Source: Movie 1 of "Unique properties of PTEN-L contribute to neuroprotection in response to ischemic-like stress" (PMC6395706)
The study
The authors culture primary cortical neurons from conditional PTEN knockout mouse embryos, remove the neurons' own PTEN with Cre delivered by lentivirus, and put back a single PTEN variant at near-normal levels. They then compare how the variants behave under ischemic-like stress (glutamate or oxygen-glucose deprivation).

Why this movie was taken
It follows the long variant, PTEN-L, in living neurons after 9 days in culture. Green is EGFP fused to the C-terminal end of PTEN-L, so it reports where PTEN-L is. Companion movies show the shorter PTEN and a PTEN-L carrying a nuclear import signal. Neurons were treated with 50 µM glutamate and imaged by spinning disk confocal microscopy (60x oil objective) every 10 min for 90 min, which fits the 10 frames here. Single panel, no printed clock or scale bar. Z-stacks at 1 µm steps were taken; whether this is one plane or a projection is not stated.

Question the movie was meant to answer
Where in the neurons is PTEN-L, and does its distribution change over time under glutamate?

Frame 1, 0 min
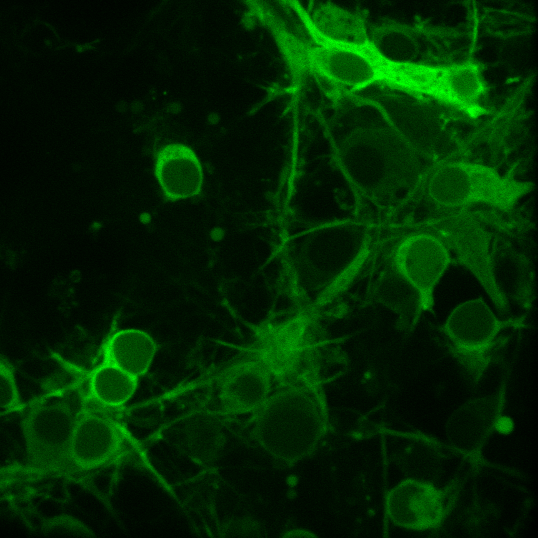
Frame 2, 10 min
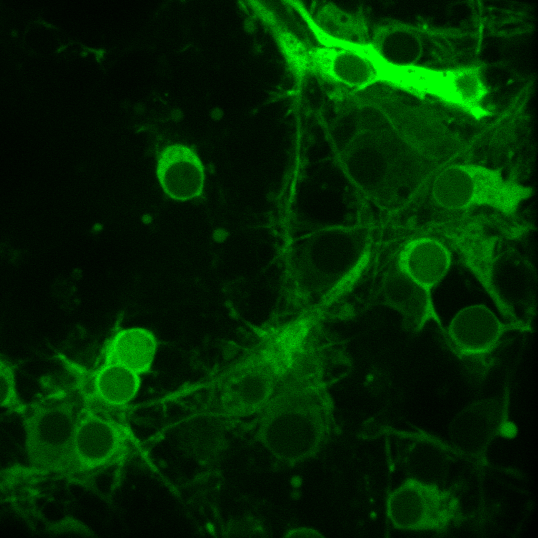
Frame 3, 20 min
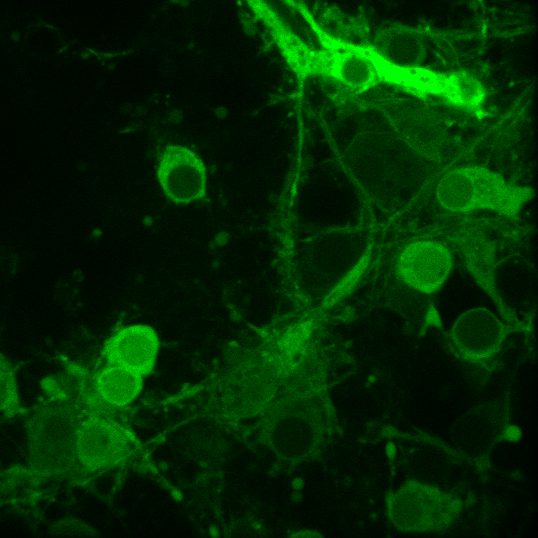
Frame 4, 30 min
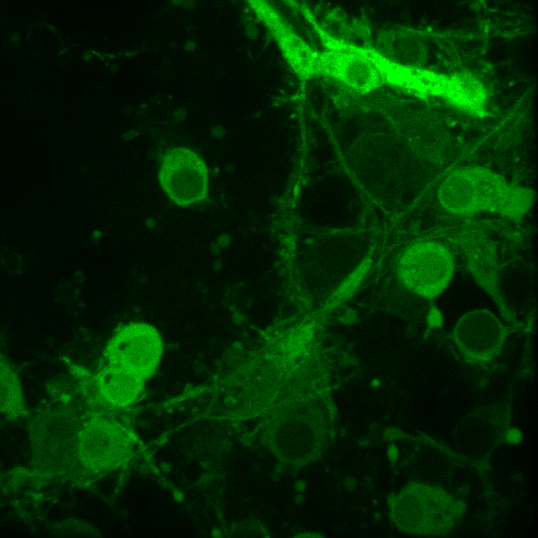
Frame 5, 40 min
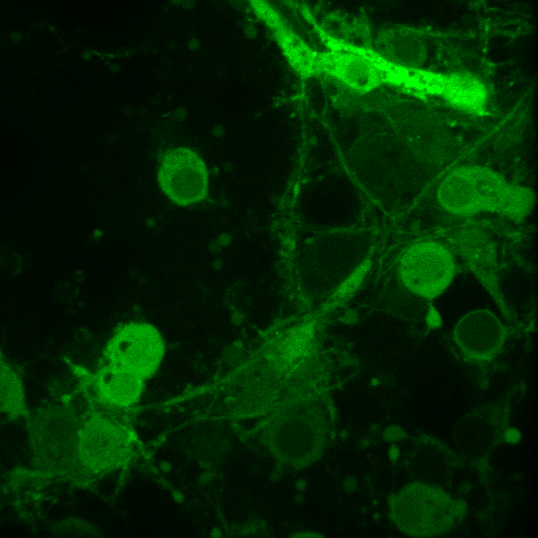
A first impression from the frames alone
One well-labelled neuron resists throughout, with the same nuclear size and exclusion. Seen: its dark interior keeps its size and a ratio near one half for 90 min while neighbours a cell diameter away equalise. A dim neuron nearby also keeps a dark nucleus. It is not inert: its outline becomes a cleaner circle. Inference: it may have fewer NMDA receptors, stronger calcium buffering, a tighter envelope or a different identity. Another reading is that the interior is a large swollen compartment rather than a nucleus, or that the cell was already compromised. It doubles as an in-field control against focus drift.

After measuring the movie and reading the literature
Two neurons keep PTEN-L out of nuclei
During 90 minutes of toxic glutamate, 13 of 15 measured neurons let the long form of PTEN into their nuclei at very different times, but two neighbouring cells (one bright, one faint) still kept it out when filming ended, even as the bright one lost cytoplasm and cell processes.

Glutamate makes most cultured cortical neurons lose nuclear exclusion of PTEN-L. The source paper describes this as an average over 20-30 cells, steepest in the first 20 minutes and nearly complete by an hour. Do some cells in this movie not follow?

Two of 15 measured cells do not. What cannot be tested should come first: there is no calcium signal, receptor or identity marker, DNA stain, or recording beyond 90 minutes, so late and never cannot be separated and no cause is shown.

The thin-rimmed cell right of centre keeps an interior radius of 19.5-20 px and an interior-to-rim ratio of 0.42-0.47 throughout. On its thinnest rim the ratio goes from 0.54 to 0.45 with unchanged rim width and position, so it stays in focus. Its nuclear signal falls 13-19% while the field fades 22%, leaving room for at most a slow gain of about 10%. A ratio taken against its thick crescent rises from 0.32 to 0.49, but because the crescent fades. The second cell, below, keeps a dark interior, ratio 0.25-0.38 from 20 minutes on, but is very faint and ticks up in the last frame. Two further faint dark cells were not counted.

The ring cell is not untouched. Its crescent and side process wither, its outline becomes a cleaner circle, and its soma loses about 30% of its fluorescence. "Resists" fits nuclear exclusion, not the whole cell.

Timing in the other 13 is uneven: half-times of 10-30 minutes in ten cells, then 50, 70 and 80 minutes in three, the 70-minute one weakly measured. The holdouts may simply be the end of this spread, my preferred reading. A distinct cell type remains possible. I first thought constant nuclear size marked the holdouts, but 4 of 13 responders also failed to shrink clearly, so that argument is withdrawn. Brightness is a poor explanation for the ring cell, since a similar one converts early; the dim cell is fainter than every responder.

Neither companion movie can show exclusion. In a second PTEN-L field in Fig. 3a and Supplementary Fig. 2, one cell looks dark inside at 90 minutes, uncommented and unmeasured.

Cultured neurons that do or do not deregulate calcium within two hours of glutamate, and spared nNOS interneurons, are known. What is left is a small new example in a PTEN-L entry assay, in one field. Its practical lesson is that the published mean hides wide timing differences and occasional cells that have not entered by 90 minutes.

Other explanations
1) Distinct resistant cell type or state, e.g. nNOS interneuron, few NMDA receptors, immature neuron or glia (about 20%). FOR: resistant minorities are documented (PMC3655281); no clear entry trend. AGAINST / untested: no marker; nNOS cells had normal NMDAR calcium responses in that paper.
2) Cell already compromised or losing cytoplasm rather than resisting (about 12%). FOR: soma signal -30% against -22% for the field and -7% for the isolated cell; withering crescent and process, bare ring at the end. AGAINST: exclusion and sharp rim persist; soma and processes present at 0 min.
3) Tighter or more stable envelope alone (about 4%). Untested; shrinkage data do not decide, since 4 of 13 responders enter without it.
4) Interior is a vacuole, not a nucleus (about 3%). AGAINST: radius about 20 px lies within the main range of neighbours (14-23 px, one at 28), smooth non-zero interior near the usual starting ratio, no second nucleus visible. No DNA stain, so not excluded.
5) Focus drift, scaling or bleaching (about 1%) for the ring cell. AGAINST: stable rim width and radius, interior unsaturated, neighbours convert in the same frames. For the dim cell, low signal is a real limit.
6) Expression level: argued against, not excluded. Dim cells with initial cytoplasm 36-53 convert by 20 min, and a cell at 90 similar to the ring cell's 94 converts by 20 min; but the dim holdout, at 20, is fainter than every responder.

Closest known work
Nearest opened: PMC9313431, rat cortical neurons under 100 µM glutamate that do or do not undergo delayed calcium deregulation within 2 h. Same: cell-to-cell variability with non-responders on this timescale. Different: calcium/protease readout, no nuclear entry. PMC3655281 (opened): nNOS(+) striatal neurons resist NMDA toxicity despite normal calcium responses. Same: a resistant minority; different: identity known, striatal, ROS readout. PMC6395706 (source, opened): same system, mean only. Abstract only: PMC8909474 (nNOS cells spared), PMC5206745 (calpain cleaves nucleoporins in motor neurons), PMC7184752 (envelope leakiness in apoptosis). LEFT AS NEW: only that 2 of 15 cells in this field still exclude PTEN-L at 90 min, and that entry half-times among the other 13 span 10-80 min.

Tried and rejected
Withdrawn after rechecking: the claim that the holdouts lack a linked shrinkage-plus-entry step (9 of 13 responders shrank, 4 did not). The thick-crescent denominator suggested slow equalisation (0.32 to 0.49), but the thin rim did not agree. Circle fits failed for the ring cell in frames 1-2 and for converted cells. Two more dark-interior cells (DIM2 and a far-right cell) were too faint or too near the edge and were left out of the 15; including them as holdouts would make 4 of 17. Automatic tracking lost several NLS nuclei, so that movie is used by eye only. Literature searches found no paper on neurons refusing PTEN-L nuclear entry.

